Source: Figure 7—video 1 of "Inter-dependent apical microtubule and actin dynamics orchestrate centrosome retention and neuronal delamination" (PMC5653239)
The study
The authors film cells in living slices of chick embryo spinal cord to study how newborn neurons detach from the ventricular (apical) surface of the neuroepithelium, and how actin, microtubules and the centrosome behave in these cells.

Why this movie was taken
It tests Drebrin, a protein that binds actin and interacts with the microtubule plus-end protein EB3. Neural tubes were electroporated in the embryo at stage HH10-12, and transverse slices were cultured in collagen and filmed by wide-field microscopy at 37°C. Scattered cells carry a Drebrin short-hairpin RNA construct, whose GFP fills the cytoplasm (green), and pCIG-Neurog2, which promotes neuronal differentiation and labels the nucleus (also green). A scrambled-hairpin control is in a separate movie. Single panel, one channel; maximum intensity projections of deconvolved images, acquired every 10 min. The printed clock runs from 0 to 810 min. The file has more frames than this interval would give, so images are probably repeated or blended. No scale bar or label for the apical side is visible in the first and last frames.

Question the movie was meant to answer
How do the shape and position of a Drebrin-shRNA cell and its process change over time, and does the cell stay attached to the apical surface or detach?

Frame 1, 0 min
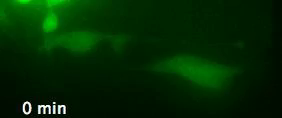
The system is the chick spinal cord neuroepithelium at the point where it makes neurons. Its progenitors span from the ventricular (apical) surface to the basal side and are held at the ventricle by cadherin-based junctions backed by an actin cable. A newborn neuron moves its cell body basally but stays tethered by a thin apical process. Earlier work from this field shows that actomyosin constriction then cuts off the apical tip, leaving membrane at the ventricle while the process and centrosome withdraw. Drebrin binds actin and interacts with EB3 at microtubule plus ends, so it could couple the two cytoskeletons during this cut. Here, Neurog2 pushes cells toward neuronal fate while the hairpin depletes Drebrin, testing whether they can still detach.

At the start, the most isolated cell has an elongated, tapering body, with a faint extension from its narrow end and a short point at the other, as expected of a bipolar cell within the epithelium. A fine process lying beside it ends in a small swelling, possibly an apical endfoot, but its parent cell is unclear. Brighter cells crowd nearby. Because the ventricle is unmarked and GFP fills both cytoplasm and nucleus, neither attachment nor nuclear position can be settled yet.

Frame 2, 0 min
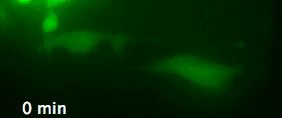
The cells have not visibly changed: the clock still reads 0 min, so this is almost certainly the same time point shown again, and it carries no information about how stable their attachment is. The isolated cell keeps its tapering bipolar body, and the fine process beside it still ends in its small swelling, with no retraction or break. The slight softening of neighbouring cells' outlines is too small to be read as movement or as a change in GFP level.

Whether the Drebrin-depleted cells stay tethered can only be judged once the clock advances. In earlier work on this tissue, the apical process is cut and withdrawn over tens of minutes to hours, so 10-min sampling should catch the withdrawal, though probably not the cut itself in detail.

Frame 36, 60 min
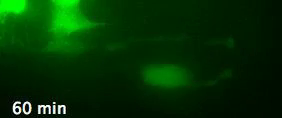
The isolated Drebrin-shRNA cell is moving its body away from the ventricle while its tip stays almost in place, the normal first step of a Neurog2-driven neuron leaving the proliferative zone. The short point seen at the start is drawn out step by step over the hour into a thin process, as the body shortens, shifts basally and becomes compact. The tip drifts basally only about a quarter as far as the body, in step with the neighbour's endfoot, so that drift is probably tissue movement. The process still ends in a small swelling, level with the endfoot-like tip of the neighbouring process. Two tips holding the same line make this very probably the apical surface, so the cell is still attached at 60 min.

The body is probably carried by nuclear translocation along microtubules, perhaps helped by actomyosin. Drebrin depletion evidently does not block this movement, though knockdown in this cell is not measured. The process bends near its tip by 60 min, perhaps because it is slack, but bending alone is not detachment. The neighbouring process, which probably belongs to the dim, more basal cell, also keeps its tip. A bead stands just behind that endfoot at 30 min and is gone by 40 min, probably cytoplasm passing along the process; its faint gaps are likely focus rather than breaks.

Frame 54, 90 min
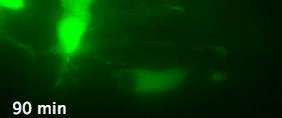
The isolated Drebrin-shRNA cell has probably paused, still tethered at the ventricle. Its body moves slightly further basally, but its own endfoot and its neighbour's shift about as far in the same direction, so much of this is probably tissue movement. From 80 min its basal end opens into thin arms around a round, unlabelled space, possibly an untransfected cell that its basal process must squeeze past. The connecting process fades from 70 min, leaving the swelling at 90 min seemingly separate from the body. This could be an early cut, but the body dims too, so thinning or defocus is at least as likely. A cut should be followed by withdrawal of the process, and none is visible yet.

A bright cell lying more basally is reorganising faster. Its apical-facing spike shrinks by 80 min as its body tapers along the perpendicular axis, and by 90 min fine branched protrusions extend from the tapered end. These resemble exploratory neurites, probably actin-driven and stabilised by microtubules. If this cell is Drebrin-depleted, such protrusion remains possible; whether it has detached is unclear.

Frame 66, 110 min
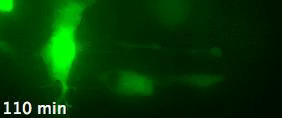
The isolated Drebrin-shRNA cell resumes its basal move while still tethered: its body shortens and shifts away from the ventricle, mostly by 100 min, but its apical tip barely moves. A thin GFP-filled strand again links body and tip at 100 min, so the gap at 90 min was more likely thinning or defocus than a cut. By 110 min the swelling at the tip has grown into a long spindle, perhaps as cytoplasm shifts into the process, although another cell entering focus could look similar. The strand is faint again but shows no clear withdrawal. The neighbouring process also keeps its tip.

The bright basal cell's body advances across the apico-basal axis, behind its branched end. Those branches gather into a thicker process with splayed filaments at 100 min, then a branched stalk at 110 min. This resembles nuclear translocation into a leading process, probably microtubule-based with actin-driven exploration at the tip.

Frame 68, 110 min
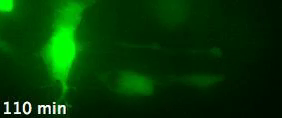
The cells have not visibly changed: the clock still reads 110 min, so this is almost certainly the same time point repeated, and it says nothing new about how stable the attachment is. The isolated Drebrin-shRNA cell keeps its compact body and the spindle at its apical end, joined at most by a very faint strand. The neighbouring process keeps its endfoot, and the bright basal cell its branched stalk.

What comes next should show what the spindle is. If it is cytoplasm pooled in this cell's own apical process, it should shrink or shift as the body moves or the process withdraws. If it is a second cell coming into focus, it should move independently, and the first cell's attachment would have to be judged without it.

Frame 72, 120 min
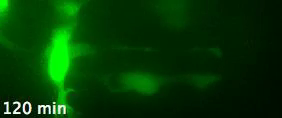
The isolated Drebrin-shRNA cell's basal advance has stalled, and its body slips slightly back toward the ventricle while its tip stays close to the same line. A faint strand is visible again between body and tip, supporting a continuous apical process; recoil along this tether or nuclear movement could explain the backward shift. The apical spindle becomes shorter and more wedge-like, which favours cytoplasm pooled in the cell's own process, though a second cell is not excluded. At its basal end the thin arms still wrap an unlabelled round space, and one is now a sharper spike; this is probably the basal process passing an untransfected cell, an obstacle that could contribute to the stall.

The bright basal cell's body narrows and advances perpendicular to the apico-basal axis, into a thickening leading process with side branches, consistent with continued nuclear translocation. A dim wedge emerges beside it, in line with the neighbouring process, supporting a more basal parent cell; it could instead be a stub of the bright cell itself. That process still keeps its endfoot, now hooked, despite gaps along its length.

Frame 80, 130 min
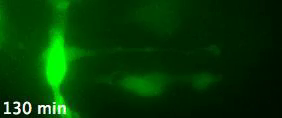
The dim basal cell is now revealed as the likely parent of the neighbouring process, and it is still attached to the ventricle. Its wedge-shaped body tapers into a thin strand that can be followed almost unbroken to the endfoot, which is rounder but holds the apical line. The gaps noted earlier were therefore focus or thinning, not cuts. Because the wedge overlaps the bright cell, the process could still belong to that cell.

The isolated Drebrin-shRNA cell also shows no withdrawal. Its body lengthens slightly toward the ventricle, continuing the pause in basal movement. The apical swelling rounds up, leaving a short point at the apical line, as expected if cytoplasm pools just behind an anchored tip; a separate cell remains possible because the connecting strand is barely visible.

The bright cell keeps moving perpendicular to the apico-basal axis. Its side branch disappears as the leading process becomes smoother, and a trailing process draws out behind it, probably reflecting branch pruning during nuclear translocation.

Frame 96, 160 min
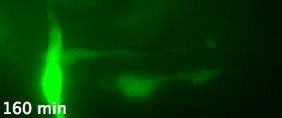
The isolated Drebrin-shRNA cell is still tethered, and its apical swelling now looks like part of its own process. From 140 min a continuous strand joins body and swelling, which stretches into a spindle by 150 min and is flatter and dimmer by 160 min, while its tip holds the apical line. This is as expected if pooled cytoplasm is redistributing, making a separate cell less likely. The body becomes more compact and edges basally again, probably by renewed nuclear movement.

The bright cell travels on perpendicular to the apico-basal axis, with its trailing process tapering to a point. The neighbouring wedge does not follow it, which supports a separate cell rather than a stub. That cell's process thickens near its body, perhaps as cytoplasm enters it, but by 160 min the strand fades short of a small, dim endfoot that has shifted slightly. This could be an early cut, but without withdrawal, thinning or defocus remains as likely.

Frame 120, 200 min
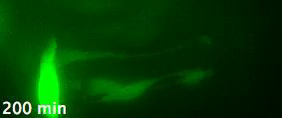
The isolated Drebrin-shRNA cell is extending basally while still tethered at the ventricle. From 170 min its body tapers toward the thin apical strand; by 190 min a broad lobe pushes out basally, leaving the body long and notched at 200 min. The lobe advances into the place where the basal arms had wrapped an unlabelled space, so the cell seems to have got past that obstacle. The basal side advances far more than the apical tip, which drifts basally about as far as the neighbour's endfoot, so tissue movement explains that drift better than withdrawal. The lobe is probably cytoplasm or the nucleus entering a widening basal process, though an overlapping cell is possible. The apical swelling compacts but stays near the tip, and a fine strand is visible again by 190 min.

The neighbouring cell's strand is also traceable nearly to its dim endfoot, weakening the case for a cut at 160 min.

The bright cell keeps moving perpendicular to the apico-basal axis. Its trailing process shortens progressively as the body advances, suggesting that actomyosin contraction is pulling in its rear.

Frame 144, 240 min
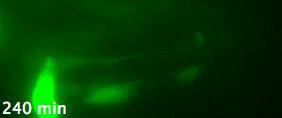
The isolated Drebrin-shRNA cell moves its body basally again, as if the rest of the cell has caught up with the lobe it pushed out earlier. The notch closes between 210 and 230 min as the bulk of the body shifts basally, and by 240 min the cell is a compact ellipse. This fits nuclear translocation into the widened basal region, although an overlapping cell leaving focus could also remove the lobe.

The cell's apical strand is traceable at 210-220 min, then fades to a gap by 240 min. Its swelling moves basally about as far as the neighbour's endfoot, while the body's apical end moves about three times as far, so tissue movement probably explains the swelling's shift and withdrawal is not established.

The neighbour's process is a stronger candidate for a cut: its visible strand now stops well short of an isolated, rounded endfoot. Its body dims too, however, so defocus remains possible.

The bright cell continues drawing its rear forward, perpendicular to the apico-basal axis.

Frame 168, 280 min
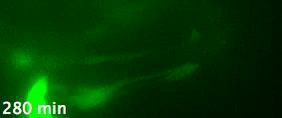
The isolated Drebrin-shRNA cell is moving its body basally while still anchored at the ventricle. From 260 min the strand reappears, and by 280 min it runs continuously from body to apical swelling, so the gap at 240 min was not a cut. The body shifts clearly basally while the tip stays almost in place. The swelling lengthens toward the body as the process straightens, suggesting that nuclear translocation is stretching the tether and drawing pooled cytoplasm along it.

The neighbour's strand still fails to reach its endfoot, which becomes smaller and dimmer, but the strand itself does not withdraw; attachment remains unresolved. Its basal part thickens into a spindle, perhaps from shifting cytoplasm. A rounded body emerges from 250 min in line with the strand's basal end and moves basally. It may be a separate cell uncovered as the bright cell moves away, because no strand visibly joins it to this process.

The bright cell continues drawing in its rear, which becomes blunt and then notched.

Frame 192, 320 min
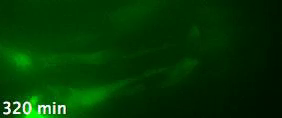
The neighbouring cell is still tethered to the ventricle. Its strand can be followed almost to the endfoot at 290-300 min, which corrects my earlier suspicion of a cut at 240-280 min. A gap returns by 320 min, but nothing withdraws and the endfoot holds its place. At 290-300 min the strand's basal end widens into a dim body of its own, next to but distinct from the rounded one, making this dim body the likelier parent. By 320 min a thickening lies closer to the ventricle, probably as cytoplasm moves along the process.

The isolated Drebrin-shRNA cell pauses its basal advance from 300 min and stays attached. By 320 min its body lengthens and tapers into the apical process, with a faint basal extension. The apical swelling dims and loosens around a fixed tip, perhaps as its cytoplasm redistributes, though defocus could contribute. A faint side strand runs from near the body toward the swelling's lower border, perhaps a second branch of the tether or another cell's process.

The bright cell's rear narrows into a curved tail and then shortens to a stub, continuing its departure perpendicular to the apico-basal axis.

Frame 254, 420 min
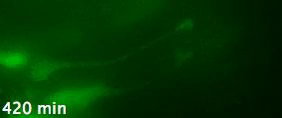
The isolated Drebrin-shRNA cell appears to reroute its tether to the ventricle. From 330 min the straight strand loses its link to the apical swelling, leaving only a short fragment by 350-360 min, while a lower, curved strand becomes continuous from body to swelling by 340-360 min. This may be the earlier side strand taking over, a slackened process changing shape, or a second cell's process. From 370 min the link breaks into faint traces and the swelling shrinks and dims, which could be an early cut or thinning. At 420 min a faint strand still points toward the swelling, with no clear withdrawal. The body moves basally about twice as far as the two endfeet, which drift together, suggesting tissue movement under a small real advance.

The neighbouring cell is still firmly tethered. By 420 min an unbroken strand joins its enlarged, club-shaped endfoot to a dim body that becomes a clear wedge from 400 min, beside the separate rounded one. This makes the wedge the probable parent. The strand's thickening fades as the wedge sharpens, perhaps as cytoplasm or the nucleus moves basally, though focus may contribute.

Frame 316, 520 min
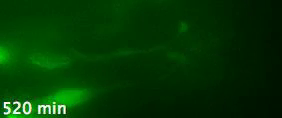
The neighbouring cell may now be starting to detach. Its process runs without a break to the endfoot through 490 min and still nearly reaches it at 510 min, but by 520 min the strand stops short and no longer points along the line to the endfoot. The endfoot also loses its tapering neck and shrinks to a compact spot that stays near the apical line. This would fit apical constriction and a cut, leaving the tip behind, but it rests on one time point, and earlier gaps in this process closed again. Its wedge-shaped body flattens into the strand at 450-470 min, then re-forms as a spindle at the strand's base by 490-520 min, perhaps as the nucleus or cytoplasm shifts along it. The separate rounded cell meanwhile leaves the field basally.

The isolated Drebrin-shRNA cell's body shortens and moves basally mainly by 470 min, then stalls. At 460-480 min a faint beaded strand can be followed from the body almost to the apical line beside its dim swelling, so the break seen from 370 min was probably thinning or focus. Attachment remains likelier than withdrawal, though the last contact is unproven.

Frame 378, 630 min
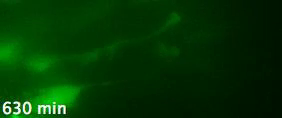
The neighbouring cell is still attached to the ventricle, so the possible cut I raised at 520 min was wrong. By 540 min its process again runs continuously from its spindle-shaped body to the endfoot, and it stays traceable through 630 min. The endfoot also regains its tapered neck. The body tapers directly into this strand at 560-570 min, confirming it as the very probable parent, then becomes compact and shifts basally by 630 min. A thickening forms along the process by 590 min and becomes irregular, probably cytoplasm moving within it, although a second overlapping process is possible.

The isolated Drebrin-shRNA cell has stopped advancing relative to its surroundings: its body drifts basally only about as far as both endfeet. It tapers into a straighter, clearer apical process by 610-630 min, perhaps under tension. Faint traces reach most of the way to its swelling at 570 min, but the visible strand later ends well short. The swelling splits into two lobes, then becomes hook-shaped, as if it extends a side protrusion or its cytoplasm redistributes. The shared drift suggests tissue movement; neither process clearly withdraws.

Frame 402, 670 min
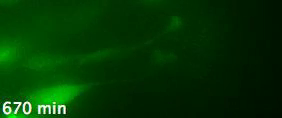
The isolated Drebrin-shRNA cell remains paused and seems to be feeding cytoplasm into its apical process. The body's blunt apical end draws out into a long taper by 670 min, and a very faint strand extends farther toward the swelling than it did at 630 min. This favours a continuous tether, although the last stretch cannot be resolved. The swelling loses its hook, dims and spreads slightly toward the body while the neighbour's endfoot shows no matching basal shift. This could be the start of withdrawal, but its apical edge moves so little that redistribution or defocus is likelier.

The neighbouring cell remains attached: its strand thins to a near-gap at 650 min, then is traceable again by 670 min to a dimmer endfoot. Its irregular thickenings merge into a smooth spindle, probably cytoplasm moving within the process. Its compact body fades and broadens from 640 min, probably leaving focus, so its position is now uncertain.

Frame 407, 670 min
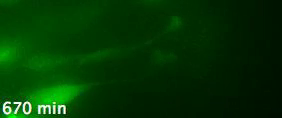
The cells have not visibly changed: the clock still reads 670 min, so this is almost certainly the same time point repeated, and it adds nothing about how stable either attachment is. The isolated Drebrin-shRNA cell keeps its long apical taper and the very faint strand leading toward its dim swelling, while the neighbouring cell's process keeps its smooth spindle and still reaches its endfoot.

The next time points should separate the two readings of the isolated cell's dim swelling. If its process is being withdrawn, the swelling should move steadily basally while the neighbour's endfoot holds its place, or the strand should shorten back toward the body. If cytoplasm is only redistributing, or the swelling is leaving focus, its apical edge should stay near the apical line even as it fades.

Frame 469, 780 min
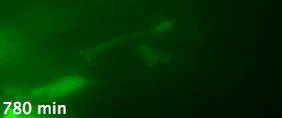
Neither cell clearly detaches, even though the neighbouring cell's process briefly looks severed. Its process is traceable through 730 min. At 740 min a bulge forms partway along it, with a gap or very thin link to a small endfoot, as if a cut tip were pulling back. The bulge then holds its position through 760 min, and by 780 min the process is nearly continuous again, with the endfoot drawn out along it. Cytoplasm pooling beside a thinned stretch fits better than a cut. Its dim body fades, so the process's basal end can no longer be traced.

The isolated Drebrin-shRNA cell's body moves basally until about 740 min, then returns toward the ventricle by 780 min, closing about a fifth of the gap to the apical line. This could be nuclear movement or recoil along a tether: a faint strand leads toward the swelling's lower side at 680-710 and 740-760 min. The swelling's bulk shifts toward the body and rounds up by 720 min, but a small apical lobe stays near the line, arguing against withdrawal. Its new spike points toward the neighbour's process. The swelling may belong to another cell, or the spike may be a lateral protrusion like those chick endfeet extend below their junctions and withdraw before delaminating (PMC8995095).

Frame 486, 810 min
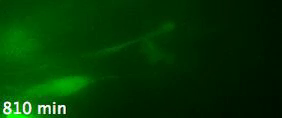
The isolated Drebrin-shRNA cell ends the movie still extending a thin process toward the ventricle, with no sign of having withdrawn it. By 800 min a fine strand leaves the body's pointed apical end and runs most of the way to the apical line, close to the dim swelling. It is fainter but still traceable in part at 810 min. This supports the swelling being this cell's own endfoot, although its spike still meets or overlaps the neighbour's process and the final contact is unresolved. The body tapers smoothly at both ends, as expected of a stretched bipolar cell.

The neighbour's process straightens and thins into a continuous strand ending at its dimmer endfoot, probably under tension. A hazy rounded body lies basally at the edge of the field, but is not clearly joined to it and may be the separate rounded cell seen earlier.

Over 810 min neither cell clearly detaches. This is consistent with Drebrin being needed for process withdrawal, but establishing that requires the scrambled-hairpin control and more cells.

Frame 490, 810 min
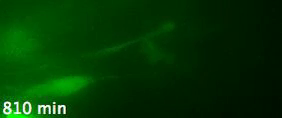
The cells have not visibly changed: the clock still reads 810 min, so this is almost certainly the final time point repeated, and it adds no evidence about how stable either attachment is. The isolated Drebrin-shRNA cell keeps its tapered bipolar body and the fine apical strand that fades before any contact with the ventricle can be seen. The neighbouring cell's process still runs to its endfoot, with the dim swelling's spike meeting or overlapping it.

The movie therefore ends with cell bodies able to shift basally, but with no clear withdrawal of an apical process. Drebrin depletion could be preventing the cut itself or the later pulling-in of the process, and this cytoplasmic GFP cannot separate the two. Nor can it exclude cells that would simply have detached later, or a thin cut hidden by poor focus.

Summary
Newborn spinal cord neurons move their cell bodies basally while a thin process holds them at the ventricle. Earlier work shows that actomyosin constriction then cuts off the apical tip and the process withdraws. Here Neurog2 promotes neuronal fate while the hairpin targets Drebrin, which may link actin to microtubules.

The isolated cell starts as a tapered body close to the apical line. By 60 min its body has moved basally and drawn out a thin apical process. Further steps follow around 100, 200-220, 250-300 and 360-380 min, with a slight backward slip at 120 min. Its distance from the apical line grows about fivefold by 380 min; after that its displacement mostly matches tissue drift, and it returns toward the ventricle by about a fifth of the gap at 750-780 min. Its tether changes route at 330-360 min, then fades and reappears (460-480, 610-630, 800 min). A neighbouring cell's process repeatedly looks broken (240, 520, 740 min) but becomes traceable again, still ending in its endfoot. Its parent is a dim wedge- to spindle-shaped body, distinct from a rounded cell that leaves basally. A brighter cell extends a branched process from 90 min, moves perpendicular to the apico-basal axis and leaves the field.

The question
The movie answers this partly. The Drebrin-shRNA cell becomes compact, shifts basally and stretches a thin apical process (0, 110, 240 min). It ends as a tapered bipolar cell with that process still extended (630, 810 min). I saw no clear detachment: no process shortens steadily back to its body, and both apical endings drift basally together, which fits tissue movement. In the scrambled-hairpin movie one process behaves differently: its bright tip leaves the ventricle and travels back toward the cell body within about an hour (790-850 min). That control process had, however, stayed at the ventricle since its movie began at 110 min, with similar gaps, so 810 min of attachment in one or two cells cannot establish a block. The neighbour's continuous process and endfoot are the clearest evidence of retained attachment. The isolated cell's final contact is unresolved, and its swelling may belong to another cell. A role for Drebrin needs more cells and confirmed knockdown.

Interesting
1. Thickenings form, merge and change position along the neighbour's process (30, 290-320, 590-670, 740 min). They could be cytoplasm or organelles moving within the tether, or pooling because withdrawal is blocked. Confidence is moderate that they are real and low on cause. Membrane, centrosome and nuclear markers, compared with controls, would test this.

2. The isolated cell's apical swelling splits into lobes and grows a spike toward the neighbour's process (560-810 min). It may be a lateral protrusion, which chick endfeet extend below their junctions and withdraw before delaminating (PMC8995095), so keeping one would fit delayed detachment. Confidence is high for the shape change, low for the identity. A membrane label with an N-cadherin marker would test it.

3. The bright cell makes branches, loses some and draws in its rear while moving perpendicular to its neighbours (90-320 min). In chick oculomotor neurons, Drebrin hairpins blocked leading-process formation and migration (PMC3356577). This cell may therefore be weakly depleted, or spinal neurons may not need Drebrin for this movement. Confidence is high for the movement, low for either reading. Drebrin staining, neuronal subtype markers and rescue would test it.

